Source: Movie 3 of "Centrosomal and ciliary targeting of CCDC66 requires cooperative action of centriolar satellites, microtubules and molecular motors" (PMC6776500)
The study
The authors ask how CCDC66 is targeted to centrosomes and cilia, and what part centriolar satellites (membrane-less granules), microtubules and motors play. They use live imaging, photobleaching and single-particle tracking in cultured human cells.

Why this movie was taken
It belongs to a set (Movies 3-5) on the behaviour of individual satellites. The cells are most likely untreated, interphase human retinal pigment epithelial RPE1 cells stably expressing GFP-CCDC66 at near-endogenous levels; the movie's caption does not confirm this. GFP signal is shown in white; CCDC66 localizes to the centrosome and to satellites, but no label says which spot is which. A red circle marks one spot in the first frame, and red-to-yellow marks appear later, probably a time-coloured track overlay. Single panel, 96 frames. The printed clock runs from 0.00 to 135.85 s, about 1.43 s per frame. Scale bar present, length not given.

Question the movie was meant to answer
How do individual satellites behave over time relative to the centrosome and to one another?

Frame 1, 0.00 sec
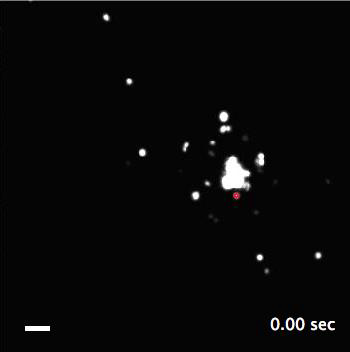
The cell keeps CCDC66 in two connected places: the centrosome, which organizes the microtubule array, and centriolar satellites, granules without a membrane that in other work are scaffolded by PCM1 and hold many centrosome and cilium proteins. Satellites typically gather around the centrosome because dynein carries them toward microtubule minus ends, which are focused there in many interphase cells, while kinesins and diffusion can move them outward. That traffic is thought to control how much protein reaches the centrosome and cilium. By following single GFP-CCDC66 granules, the experiment asks whether they are carried in directed runs, jiggle in place, exchange with the centrosome, or fuse and split.

At the start, most of the visible CCDC66 sits in one dense, irregular mass, probably the centrosome plus satellites packed too tightly to resolve; saturated signal hides any centrioles within it. Discrete granules of differing brightness surround it, thinning toward the periphery, as expected if satellites are drawn inward. Several touch as pairs, which could be fusing, dividing or merely overlapping. The circled granule, probably a satellite chosen for tracking, lies just outside the mass, where it could be arriving, leaving or tethered. One frame cannot reveal which.

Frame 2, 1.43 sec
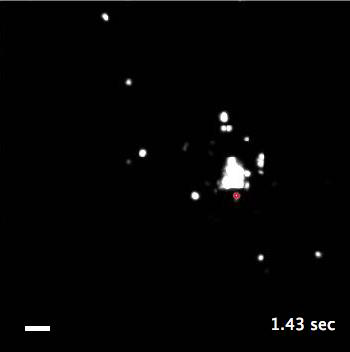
Over this 1.43 s the satellites mostly jiggle in place, and none makes a clear directed run. The brighter granules, near and far from the central mass, shift by less than their own width and in differing directions. That fits granules confined by crowded cytoplasm or loosely tethered to microtubules, though motors could be engaged but paused. The circled granule holds its place beside the mass, neither joining nor leaving it.

Several fainter granules nearly vanish without moving sideways, including the touching pair away from the mass, while others brighten where they were already dimly visible. Opposite changes at fixed positions probably mean granules shifting in depth relative to the focal plane, or a slight focus change, rather than CCDC66 leaving some and loading onto others. The same caution applies to the pair above the mass, whose two members now look more equal and distinct, and to the sharper lobes at the mass's edge: neither yet shows splitting.

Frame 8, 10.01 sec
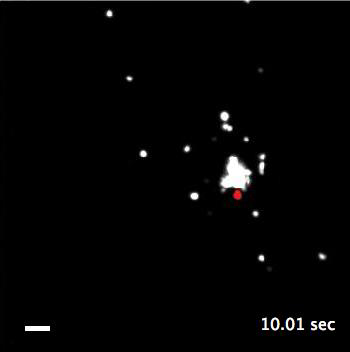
Over these 8.6 s most satellites stay confined, while a few near the centrosome rearrange. The tracked granule's marks pile up into one solid dot beside the mass, so it wanders by less than its own width, probably tethered or caged rather than being carried.

On the opposite side from the peripheral pair of granules, a CCDC66 lobe pushes out of the mass by 4.29 s and stands apart by 5.72 s, then dims. This is probably a satellite leaving, by a short motor step or diffusion, although a faint granule nearby earlier makes its identity uncertain. In the vertical cluster beside the mass, the middle granule separates from the upper one and closes on the lower. They now form one elongated body, either merging or overlapping.

The double granule above the mass blends and resolves again, which argues against stable fusion. A distant granule almost vanishes, then returns in place, strengthening the case for movement in depth; the new granule below the mass, arriving without a visible path, probably entered focus too.

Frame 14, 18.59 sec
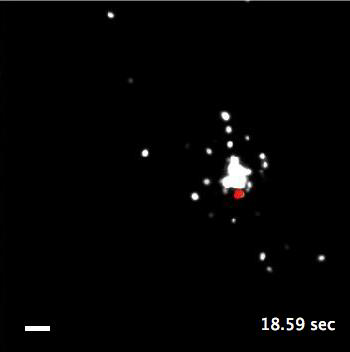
One satellite probably makes a short move toward the centrosome and then stops, while most others remain confined. Above the mass, the double granule gives way to a single one, and by 12.87 s another sits between it and the mass, where it stays through 18.59 s. This could be one member of the pair stepping inward by dynein, but faint granules to the side at 11.44 s could also be its source. The resulting row might reflect a shared microtubule; none is labelled.

The elongated body beside the mass was overlap or brief contact, not lasting fusion: its members separate by 14.30 s, the middle granule shifts back toward the upper one, and the lower dims.

Toward the periphery, a satellite fades in place while one nearer the centrosome brightens in place; both are visible together, so this is not an inward run. Another flickers repeatedly at a fixed position, favouring depth changes over CCDC66 unloading. The tracked satellite's path barely spreads, so it remains confined beside the mass.

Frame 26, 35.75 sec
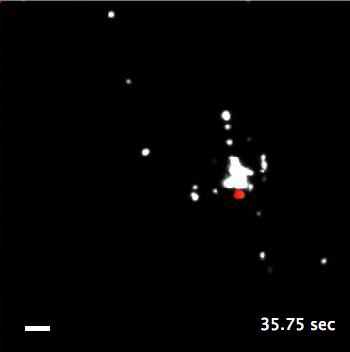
Satellites beside the centrosome rearrange over seconds, while most others stay caged. On the side facing the isolated bright satellites, a granule probably steps inward between 18.59 and 21.45 s and then holds next to the mass, consistent with a brief dynein pull followed by a stall. It is missing at 31.46 and 32.89 s but visible at the same place at 34.32 s, so it most likely leaves and re-enters focus rather than docking and unloading its CCDC66. Another granule nearby at the start of the step keeps its identity uncertain.

In the row above the mass, the middle satellite shifts slightly outward by 30.03 s and the innermost follows by 32.89 s, while the outermost barely moves. They are therefore not moving as a unit, though they could still share a microtubule. A small granule also appears against a bright satellite by 32.89 s, with no visible path; the larger one does not obviously dim, so docking or a focus change seems likelier than splitting. The vertical cluster again touches without merging, and the tracked satellite remains confined.

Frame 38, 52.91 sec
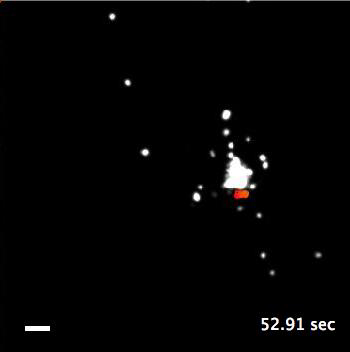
The tracked satellite hops sideways and is caged again after about 40 s of close confinement. Its track spreads by somewhat less than one granule width along the edge of the mass between 40 and 45 s, then barely grows. Other satellites shift much less over those seconds, so this is its own movement rather than drift of the whole cell. A brief motor engagement could cause it, as could diffusion after a tether lets go. Running alongside the mass, the hop brings no delivery to the centrosome.

Elsewhere, steps punctuate pauses. The outlying satellite on the side beyond the tracked one moves inward by nearly two granule widths between 40.04 and 44.33 s, its signal briefly streaked, and then slips partly back outward by 52.91 s. A short dynein pull against an elastic tether would do this, as would wandering within a loose cage. A fainter granule flickering closer in holds one position, so it is a separate satellite. In the row above the mass, the middle satellite shifts inward mostly between 44 and 47 s, the innermost drifts inward earlier and more slowly, and the outermost stays put, so they are regulated separately. A granule also resolves at the mass's tip, either emerging or uncovered as the mass rearranges.

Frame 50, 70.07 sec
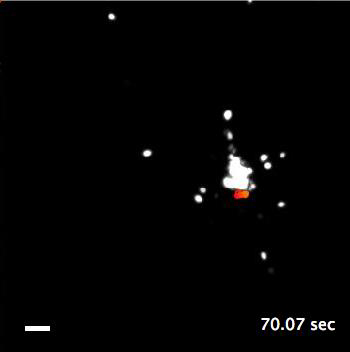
One satellite makes the clearest inward run so far. The outlying satellite beyond the tracked one stays near its place until 58.63 s; at 60.06 s a granule of similar size sits two to three granule widths closer in, and by 61.49 s it lies about half as far from the mass. The two steps point almost straight at the centrosome, the second covering about six granule widths in 1.43 s, and the satellite then stays put through 70.07 s. Catching it partway makes two granules swapping focus unlikely. So long and straight a run, ending in a stall, suits dynein pulling it along a microtubule and then pausing or letting go, although neither is labelled.

In the row above the mass, the innermost satellite dims from 61.49 s and briefly bridges to the mass at 67.21 s, but separates again in the next frame, so this contact is not docking. The next one shifts slightly inward at the end and the outermost stays anchored. Meanwhile a peripheral satellite fades, returns at 67.21 s and vanishes again at one position, favouring depth movement over CCDC66 loss. The tracked path stops spreading, so that satellite is still caged, unless tracking has ended.

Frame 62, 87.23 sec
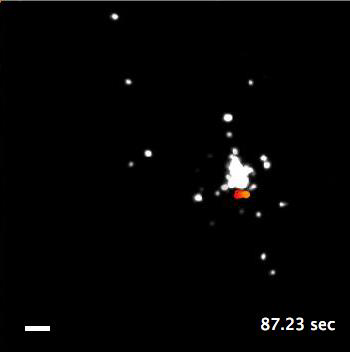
Satellites at the edge of the centrosomal mass rearrange while most others stay caged. On the side facing the bright satellite and its small companion, the mass's lobe fluctuates, then by 87.23 s draws back, leaving two granules strung outward. The inner one is probably a satellite splitting off the cluster. The outer may be one already faintly present there, so this is not clearly an outward run.

In the row above the mass, the innermost satellite is clear of the mass again by 72.93 s, then moves in after 81.51 s and touches the tip by 87.23 s. A short dynein pull could bring it there, but contact alone does not show that it has docked. The outermost, anchored until now, shifts slightly inward, perhaps through a short dynein pull or slack in its tether.

The bright satellite elongates at 75.79 s as its companion disappears, but the companion returns beside it, arguing against lasting fusion. Several granules beneath the mass blink at fixed positions, favouring depth movement over repeated CCDC66 loading. The tracked path barely lengthens: that satellite remains confined.

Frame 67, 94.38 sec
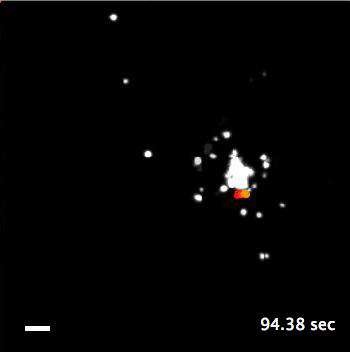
The long-anchored outermost satellite above the centrosomal mass breaks free and is carried alongside the centrosome. It edges inward by 90.09 s and stretches sideways at 91.52 s. By 92.95 s its place is nearly empty, and a bright elongated granule sits about three of its own widths away, on the mass's flank. By 94.38 s it lies farther along that side: the granule there matches it in size better than it matches the smaller neighbour seen just below at 92.95 s. So fast a run, after about 90 s of confinement, suits motor transport better than free diffusion. The move begins inward, then turns parallel to the mass and brings it no nearer, so this satellite probably followed a microtubule not aimed straight at the centrosome, or switched tracks.

The next satellite in the row stays put, confirming independent control, while the innermost keeps contact with the mass's tip. Of the peripheral pair beneath the mass, the outer fades and a granule appears touching the inner: an inward jump, a split or a focus change. The tracked satellite's path does not spread.

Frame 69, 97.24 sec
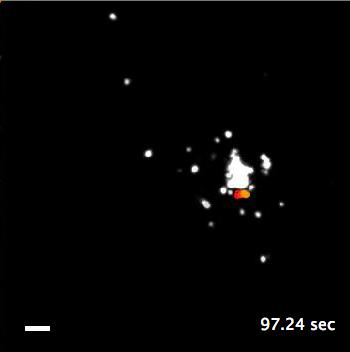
A second satellite starts to run as the first one stops. The escaped satellite makes one more shift along the centrosome's flank before 95.81 s, then nearly stops level with the mass. The bright satellite lower on that flank, caged beside its small companion since the companion first appeared, now leaves its place. It advances somewhat more than a granule width in two similar steps in the same direction, and stretches along its path by 97.24 s. It skirts the mass rather than approaching it. That persistence suits motor transport on a microtubule passing beside the centrosome, though two steps cannot exclude diffusion. The companion is not visible after 94.38 s, so whether it travels too is unclear. Smaller granules appear nearby without visible paths, so focus changes remain likely.

On the opposite flank, the vertical cluster closes into one nearly continuous body as its faint lowest granule moves closer. Similar contacts came apart earlier, so this is probably clustering rather than fusion. The peripheral pair briefly spreads before one member nearly vanishes in place, favouring depth movement over merging. A small granule resolves beneath the mass, either shed from it or entering focus. The tracked path does not spread.

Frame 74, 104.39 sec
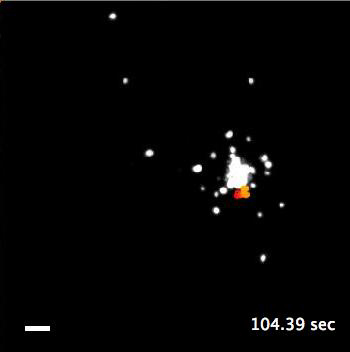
The tracked satellite moves inward to the edge of the centrosomal mass. After staying caged along the mass's edge for nearly a minute, its path turns toward the mass at 98.67 s, advances by a little less than a granule width and then lingers at the edge through 104.39 s. Other satellites do not shift inward with it, so this is its own movement: a brief dynein pull or a diffusive slip could close so short a gap. Saturated signal and the track marks hide whether it docks.

The bright satellite that left its companion completes its run and stops. Between 97.24 and 98.67 s it jumps nearly two granule widths onward along much the same line, then settles slightly back and stays put beneath the mass. A third step in one direction followed by a stall strengthens the case for motor transport along a microtubule skirting the centrosome. A small granule is visible again where the companion was by 101.53 s, so the two were neighbours rather than fused. The escaped satellite only creeps slightly inward and widens.

The vertical cluster stays joined for several seconds and separates again by 104.39 s, supporting clustering without fusion. A small granule appears at 104.39 s beside one that had elongated at 102.96 s, but a granule has flickered at that spot before, so re-entry into focus is likelier than splitting. Two distant granules dim and return together, so focus is the likelier cause there too.

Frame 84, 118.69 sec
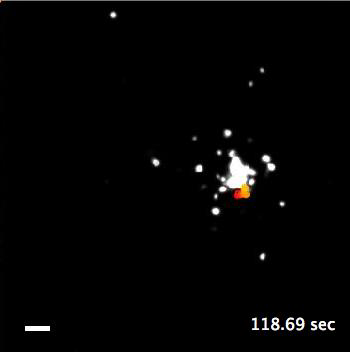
The longest-isolated bright satellite, farther out than the escaped one and on the same side, finally moves after staying caged throughout. It holds through 115.83 s, steps about one granule width by 117.26 s and creeps on by 118.69 s. The step is oblique, about as much inward as sideways. A brief motor pull on an oblique microtubule is probable, though release from a tether or local movement of the cytoplasm could also shift it; other satellites do not move with it.

Above the mass, the innermost satellite keeps touching the tip through a neck that thins and thickens, pinching almost apart at 104.39-105.82 s and again at 108.68 s. Contact this persistent could be docking, but the thinning neck shows the satellite has not simply merged. The mass's flank resolves into several small granules by the end, as if the packed cluster loosens or its depth in focus changes. The vertical cluster touches at 111.54 s and separates again, still clustering without fusion.

Two distant satellites alternate in brightness at fixed positions, but both appear at 108.68 and 118.69 s, so this is focal flicker rather than one hopping. The tracked satellite stays at the mass's edge, its path barely extending.

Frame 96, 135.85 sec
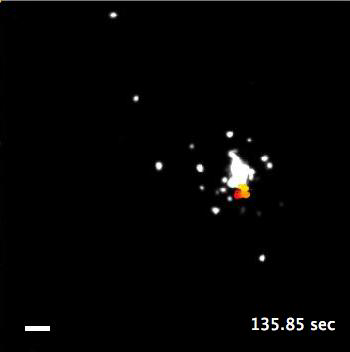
A satellite far out in the cell probably makes an inward run. It sits faint and still until 127.27 s, shifts slightly by 130.13 s, and by 131.56 s a faint signal already lies farther toward the centrosome, where the satellite holds and brightens through 135.85 s. It covers about three granule widths in all. Start, step and stall in one inward direction suit brief dynein transport; the brightening is probably entry into focus rather than CCDC66 loading. Its faintness during the step leaves some room for two granules exchanging focus.

The isolated satellite that moved at 118.69 s drifts less than its own width and is caged again, so its move was a single step. At the mass's tip, the innermost satellite stays in contact through a fluctuating neck, which fits docking, though saturation cannot separate transfer from contact. The satellite farthest below the mass appears double at 127.27 s, then single, so it shows no lasting split. The upper distant pair flickers in place and fades.

The tracked satellite slips slightly along the mass's edge at the end. Over 136 s it has closed the gap to the mass by about one granule width, mostly in one short move, and has stayed at the edge since. Most other satellites remain confined, with rare short runs and reversible contacts.

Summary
The cell keeps CCDC66 in a dense centrosomal mass and in satellites around it. In other work, PCM1 scaffolds satellites and dynein drives at least part of their movement toward the centrosome [PMC5219025]. Here most satellites stayed caged, with rare abrupt runs. One ran almost straight inward at 58.63-61.49 s, halving its distance to the mass, and a distant one probably did so over a shorter path at 127.27-131.56 s. Another, anchored above the mass for about 90 s, broke free and was carried alongside the centrosome, stopping level with it by 97.24 s. The bright satellite on that flank then left its small companion and skirted the mass in three steps up to 98.67 s.

The vertical cluster touched and separated repeatedly. Above the mass, the innermost satellite reached the tip by 87.23 s and kept contact through a neck that thinned and thickened, possibly docked.

The tracked satellite stayed caged for most of the movie. It hopped sideways along the mass's edge at 40-45 s, beyond the small drift it shares with other satellites. It then moved inward at 98.67 s and remained at the edge, closing the gap by about one granule width overall. Docking remains unresolved.

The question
The movie answers partly. Relative to the centrosome, satellites are mostly confined and occasionally run inward (58.63-61.49 and 127.27-131.56 s) or alongside it (91.52-98.67 s). The tracked one ends at the mass's edge (98.67-135.85 s). Relative to one another, they move independently and make reversible contacts: the vertical cluster is joined at 0.00 and 98.67-102.96 s but separate at 70.07 and 135.85 s. Lasting fusion and splitting are not convincingly shown here. Other movies of the set widen the range: in Movie 4 a marked satellite creeps away from the mass, and in Movie 5 two granules join for over a minute before two appear again.

Saturation and the track marks hide exchange with the centrosome, and movement in depth confuses identities. No microtubules or motors are labelled, so transport is inferred. A single cell also cannot show how common each behaviour is.

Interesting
First, two satellites on the same flank run beside the centrosome one after the other (91.52-98.67 s) instead of into it. Not every microtubule they use may end there, or they may switch tracks. I am fairly sure of both paths, less of the mechanism. Imaging labelled microtubules in fast 3D, with and without dynein inhibition or nocodazole, would test it.

Second, the upper two satellites of the vertical cluster remain neighbours for 136 s despite repeated contact and separation. They may share a tether or a local cage without merging. I am fairly sure of the association, unsure of a physical link. Correlating their motions after subtracting drift, and photoconverting one to look for CCDC66 exchange, would separate these.

Third, the base of the mass narrows by about a third between 70.07 and 135.85 s as small granules gather along its lower flank. Packed satellites may be loosening into a mobile pool. I am fairly sure of the narrowing, but have low confidence in the cause because focus could explain it. Unsaturated 3D imaging with PCM1 and centriole markers would show whether material leaves.

